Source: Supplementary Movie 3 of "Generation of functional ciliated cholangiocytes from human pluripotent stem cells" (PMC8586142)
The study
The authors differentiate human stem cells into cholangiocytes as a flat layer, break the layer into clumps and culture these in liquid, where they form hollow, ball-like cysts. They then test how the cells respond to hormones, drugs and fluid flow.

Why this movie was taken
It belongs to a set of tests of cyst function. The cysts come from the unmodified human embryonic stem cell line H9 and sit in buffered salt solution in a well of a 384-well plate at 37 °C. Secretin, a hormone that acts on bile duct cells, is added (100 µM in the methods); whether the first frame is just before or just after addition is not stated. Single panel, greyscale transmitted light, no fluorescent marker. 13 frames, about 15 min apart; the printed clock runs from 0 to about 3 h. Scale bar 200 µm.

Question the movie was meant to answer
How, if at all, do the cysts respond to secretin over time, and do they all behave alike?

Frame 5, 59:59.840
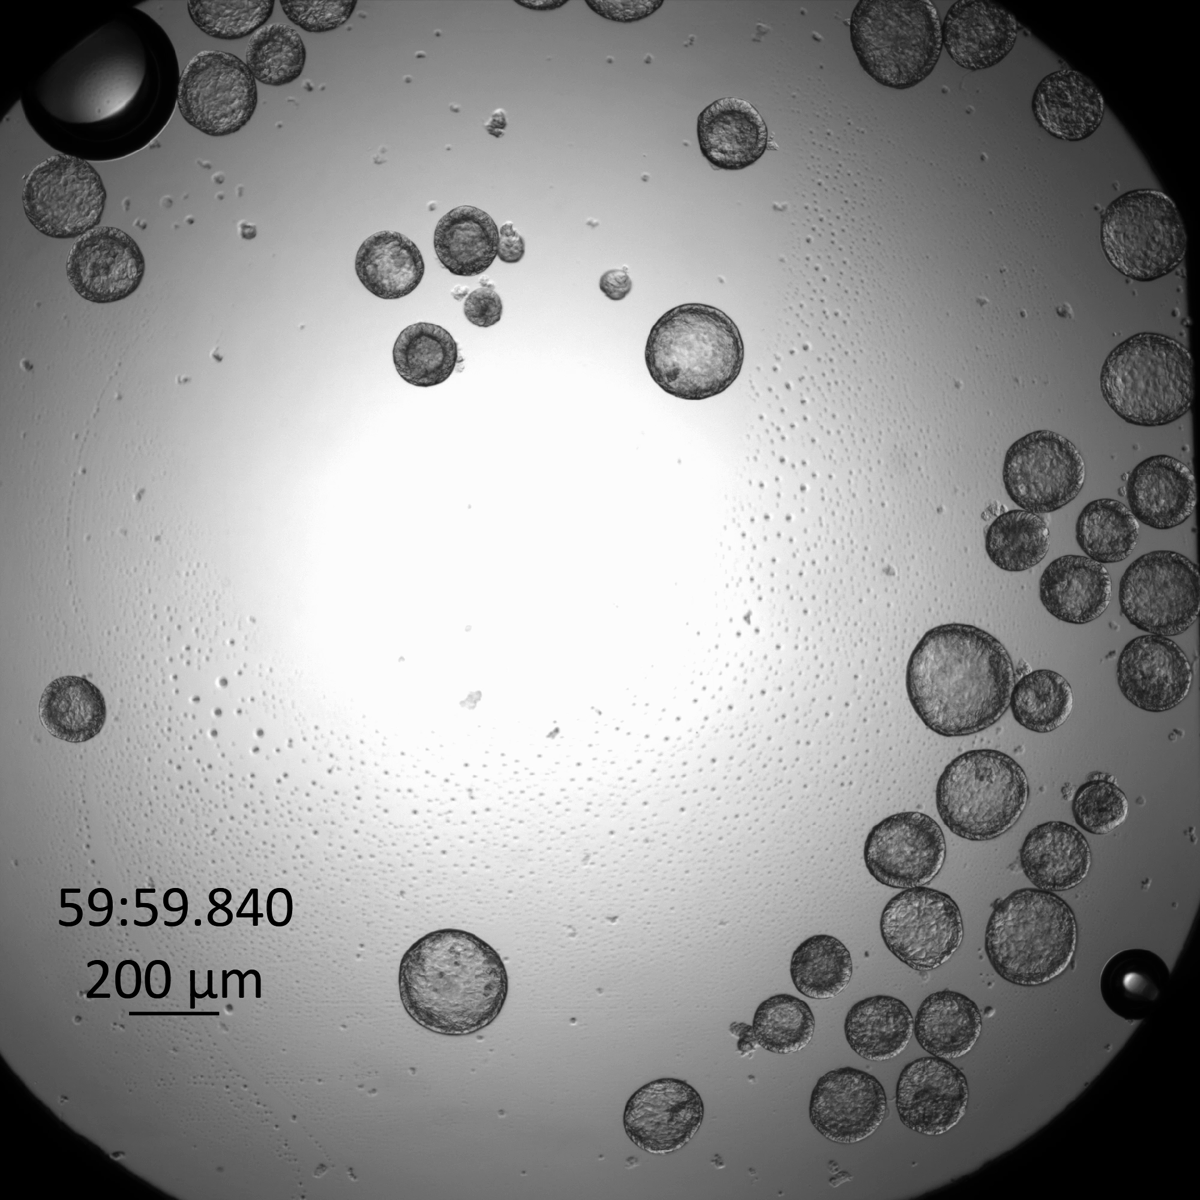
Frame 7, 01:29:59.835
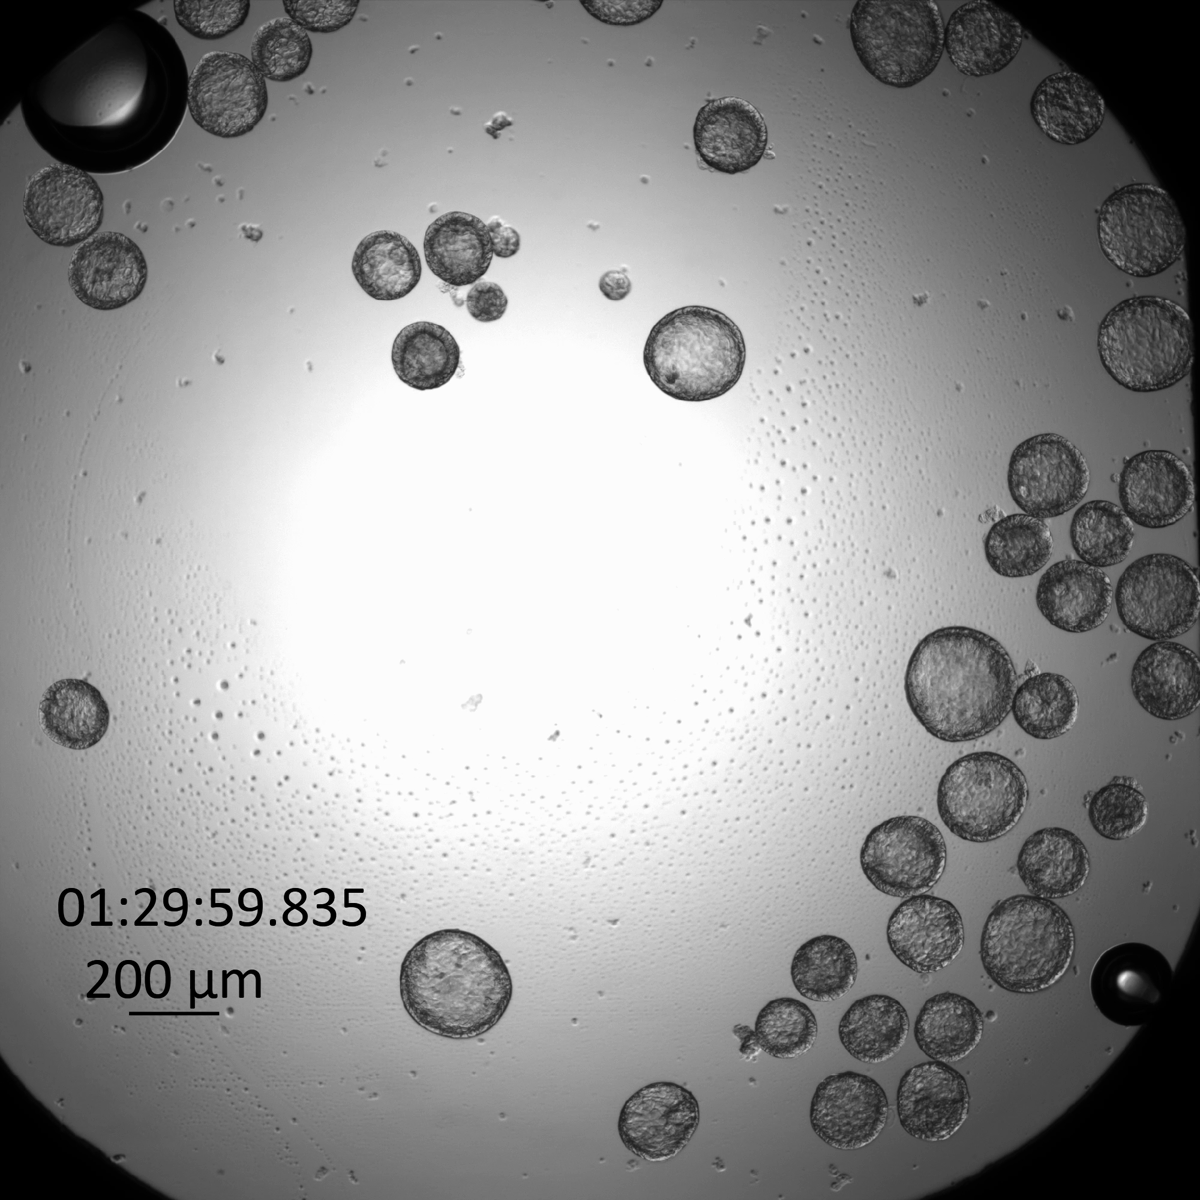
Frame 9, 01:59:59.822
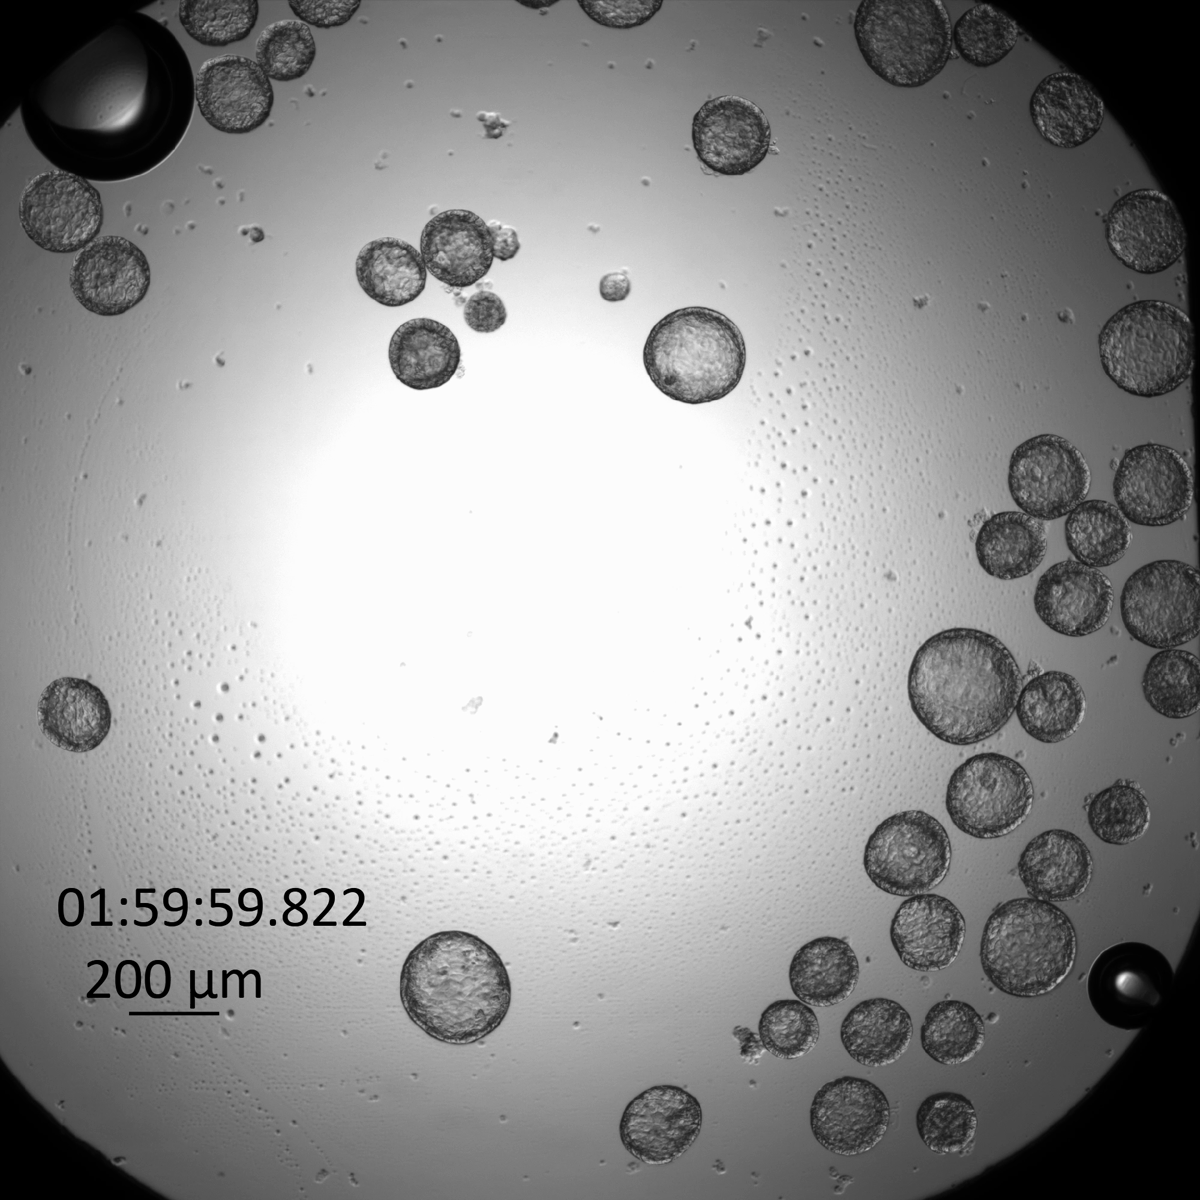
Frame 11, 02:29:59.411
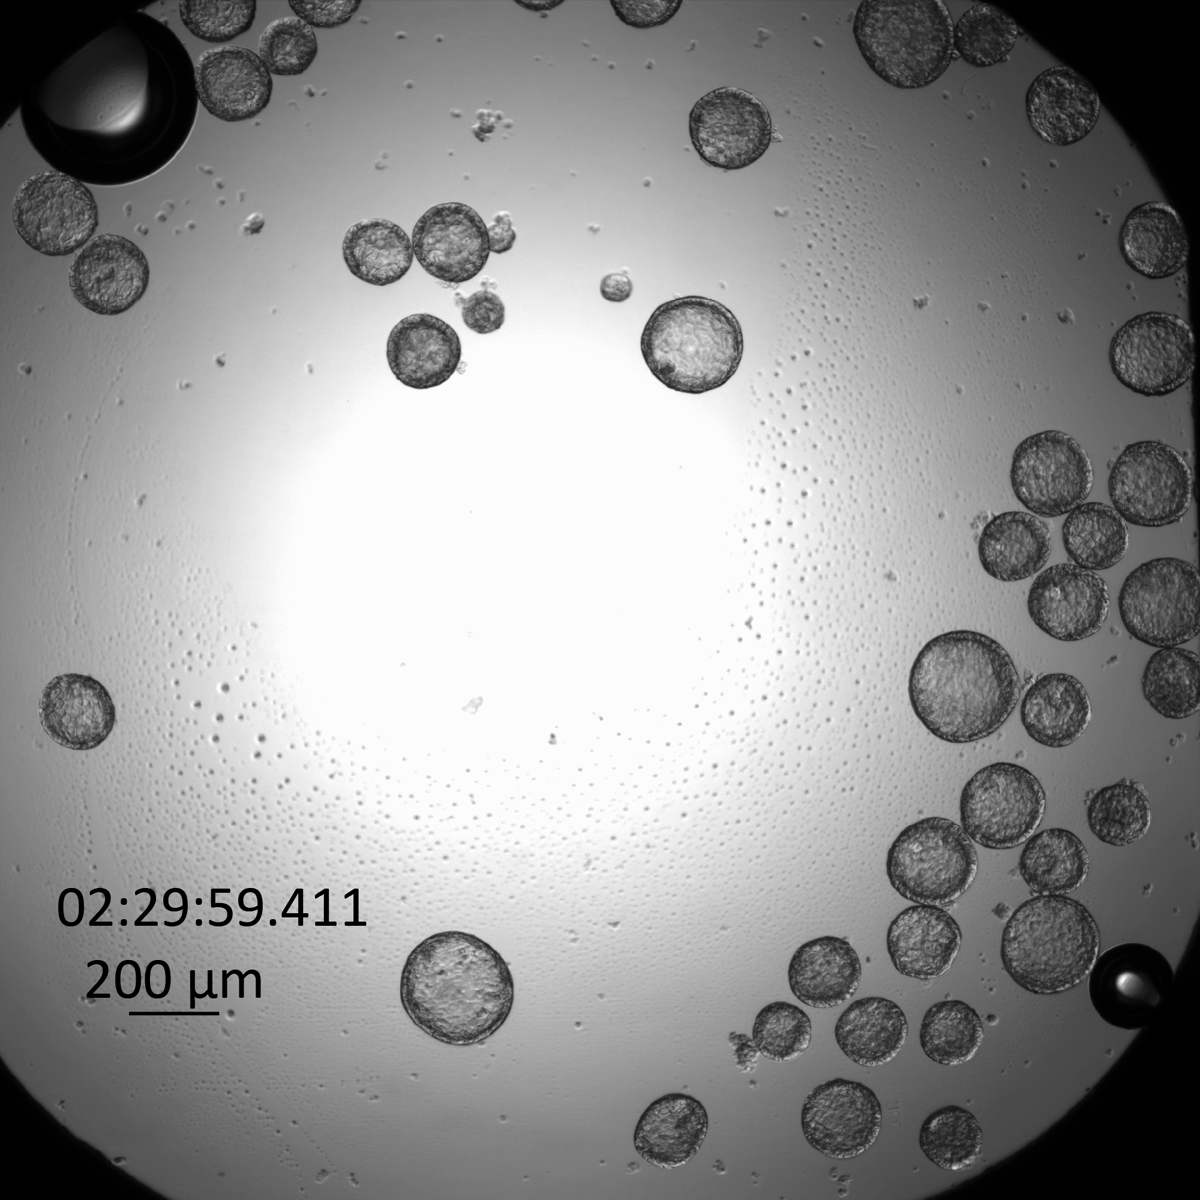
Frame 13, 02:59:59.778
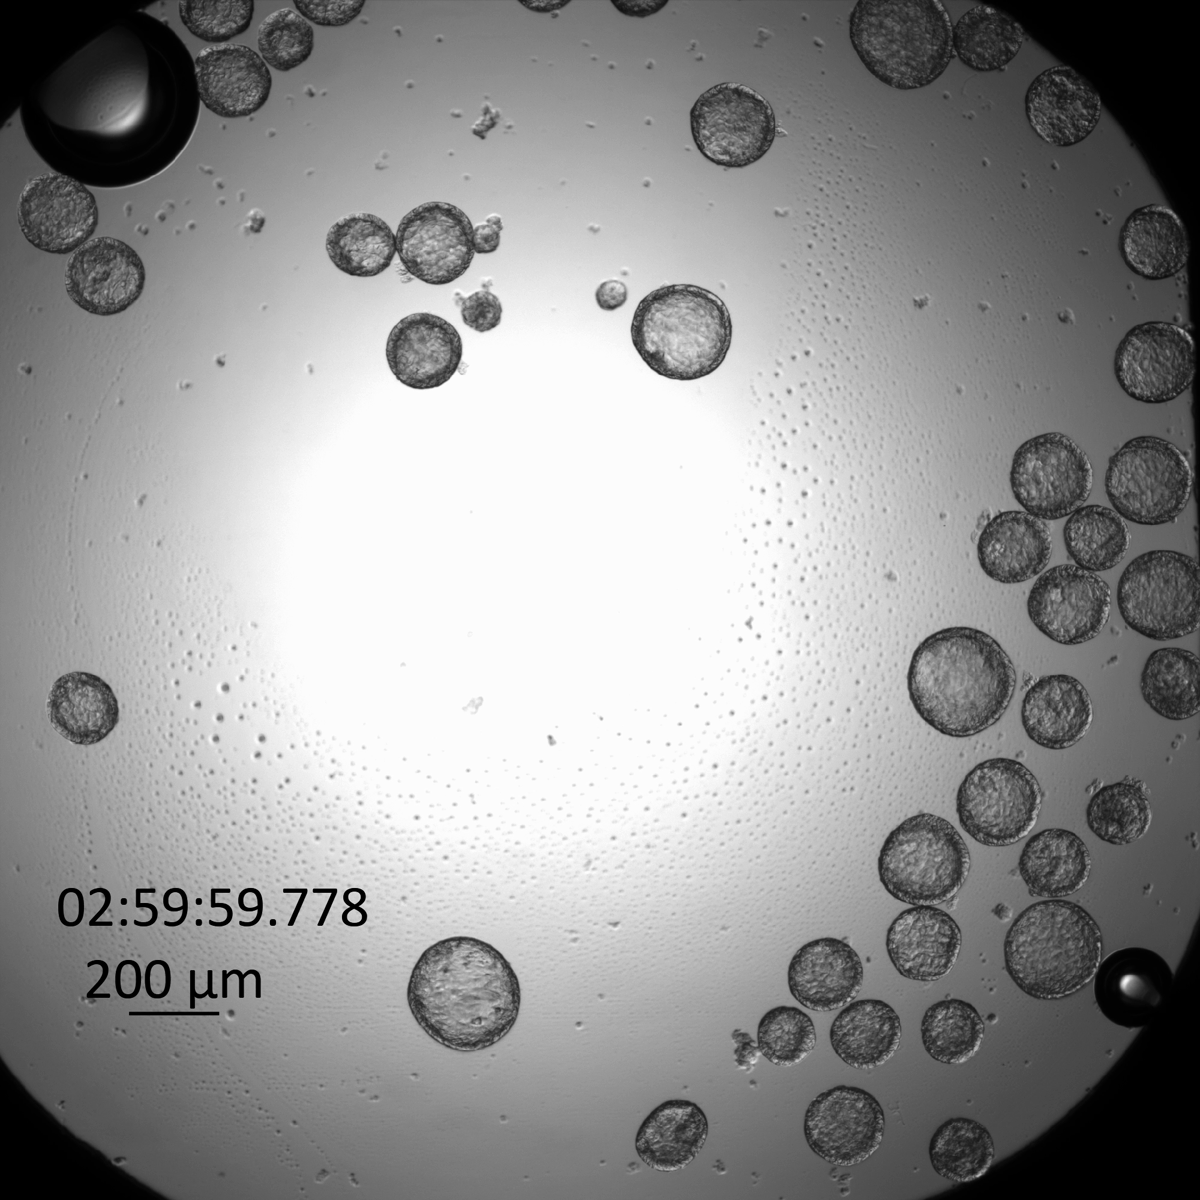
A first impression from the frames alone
Thick-walled cysts keep filling after thin-walled cysts plateau, although both gained about equally at first. Seen: my notes give both classes a diameter gain of about 5 to 6 µm at 1 h. By 3 h the cysts classed by eye as thick-walled had gained about 34 µm and the others about 7 µm, while thick walls thinned and cavities broadened. Known: equal flux per wall area should give equal micrometre gains whatever the cyst size. Inference: flux, leak or wall resistance must therefore diverge with wall state after the first hour. A folded or columnar epithelium may hold spare wall that lets it fill at low tension, whereas inflated walls may be near a tension or pressure limit where leak balances secretion. The plateau would then be mechanical rather than a weak hormone response, so percent swelling would misreport secretin sensitivity. Greater leakage among the other cysts explains part of the gap.

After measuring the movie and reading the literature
Thick-walled bile duct cysts keep swelling longest
In one well given secretin, all eight lab-grown bile duct cysts that began with thick walls kept swelling strongly from one to three hours, while only one of twenty thinner-walled cysts did so; the reason is not tested.

Secretin makes bile duct cells pump anions; water follows and a closed cyst swells. The first reader saw thick-walled cysts filling after thin-walled ones stalled. Two limits come first. Cause cannot be tested here: there is no pressure, 3D volume, inhibitor or untreated 3 h record. And the only comparison movie, with forskolin, does not show the plateau: 15 of 15 cysts with estimated walls of 12-25 µm keep filling to 6 h, with no wall dependence. It lacks thick cysts, so it cannot test that half.

Within the secretin well the pattern is strong. I tracked 37 cysts and kept 28 uncut ones with a readable wall. All 8 thick-walled cysts gain at least 20 µm in diameter from 1 to 3 h; 1 of 20 others does, and 9 of 20 shrink. An automatic wall measure agrees with my eye scores (rho=0.93) and predicts late gain (rho=-0.73). Leak explains part: 12 of 20 others and 2 of 8 thick cysts lose at least 6 µm, a difference that is not significant (p=0.21). Without leaking cysts the gap is 26.7 (n=6) against 6.0 µm (thin, n=5; p=0.004). Size-matched cysts differ as much.

The first reader's "equal at first" is true only of the 1 h total. Seven of 8 thick cysts gain more in hour 2 than hour 1, against 4 of 20 others. An initial 30 min lag is likely but fragile (p=0.02, or 0.05 without three poorly outlined cysts). Mean fold is 1.05 in both groups at 1 h and 1.22 against 1.04 at 3 h, so the paper's 1 h readout misses the split.

For a pressure or leak balance, late rate follows estimated current wall and all 8 thick cysts slow in hour 3. But 15 of 20 others slow too, the wall correlation fades after 2 h and is reversed, not significantly, in the first 30 min. I hold back-pressure against a weak hormone drive as the likelier account, inferred only. A different secretory state of thick-walled cysts, or damage in this well, remains open.

Fig. 5 and the supplements give no later time point or wall class. The nearest known result is the zebrafish ear, where a deflated, thicker-walled vesicle refills faster until it catches up. What is left as new is this split in human cholangiocyte cysts, in one well. Lumen pressure, a forskolin top-up at 90 min and a 3D lumen dye, with an untreated well, would decide it.

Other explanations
(1) Biological difference (receptor, CFTR, junction, maturation) that accompanies thick walls, about 25%. For: later acceleration; no wall dependence with forskolin, which bypasses the receptor. Against: forskolin well lacks the thick class, so it does not discriminate. Untested: no marker.
(2) Leak or damage in this well, about 15%. For: 14 of 28 lose ≥6 µm here v 0 of 15 with forskolin by 3 h (p=0.0006); a bubble grows. Against: gap holds in non-leaking cysts and before each peak; but that subset is chosen on outcome and slow leak stays possible.
(3) Passive osmotic or buffer effect, about 7%. DMSO dots are flat at 1 h; no 3 h control shown, so untested for the late phase.
(4) More secreting cells per surface: contributor only. Volume gain per wall volume is lower early in thick (0.16 v 0.31/h) and higher late (0.40 v 0.13/h), non-leaking classes.
(5) Segmentation or focus artefact, under 3%: late gains of 21-37 µm are 9-17 pixels, visible by eye.

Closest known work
PMC6773445 (nearest; passages opened): zebrafish otic vesicle. Luminal pressure thins the wall and inhibits fluid influx; a punctured vesicle with thicker, columnar wall and lower pressure refills faster until size recovers. Same: the less inflated, thicker epithelium fills faster, then slows. Differs: in vivo, developmental, pressure measured, no hormone. Left as new: the within-well split by starting wall in hormone-stimulated human cholangiocyte cysts, and that a 1 h readout misses it.
PMC10572896 (opened): uses resting lumen share for high CFTR function and swelling for a lower range. Differs: between donors, intestinal, 1 h.
PMC9171199 (opened): gallbladder organoids swell about 10% in 1 h on forskolin; in CF organoids morphology made no difference to swelling, which does not favour a general wall rule. Differs: Matrigel, no 3 h split seen.
PMC9351388 and PMC7349680 (opened): airway organoids of mixed morphology, thick and thin walls noted; no late wall-linked divergence in passages read.
PMC12238380 (opened): lumen pressure and fusion, no secretagogue.

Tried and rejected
Mask plus watershed merged touching cysts, replaced by contour fitting; first scale-bar search failed, redone. Rejected: size as cause (size matching; regression t=-5.1 for wall v 2.0 for log size); leak alone; cell number alone; a fixed thin-wall ceiling; scoring bias as cause (automatic wall measure agrees). Narrowed: the 30 min lag. Caveats: one well; 2D; contour about 5% outside the true edge; R near the frame edge. Movie 2: three of 18 cysts dropped for edge, bubble or tracking faults; 6 of 15 lose ≥6 µm at some time over 18 h, but frames after 3 h were not overlay-checked, and that includes the 3-6 h gains.

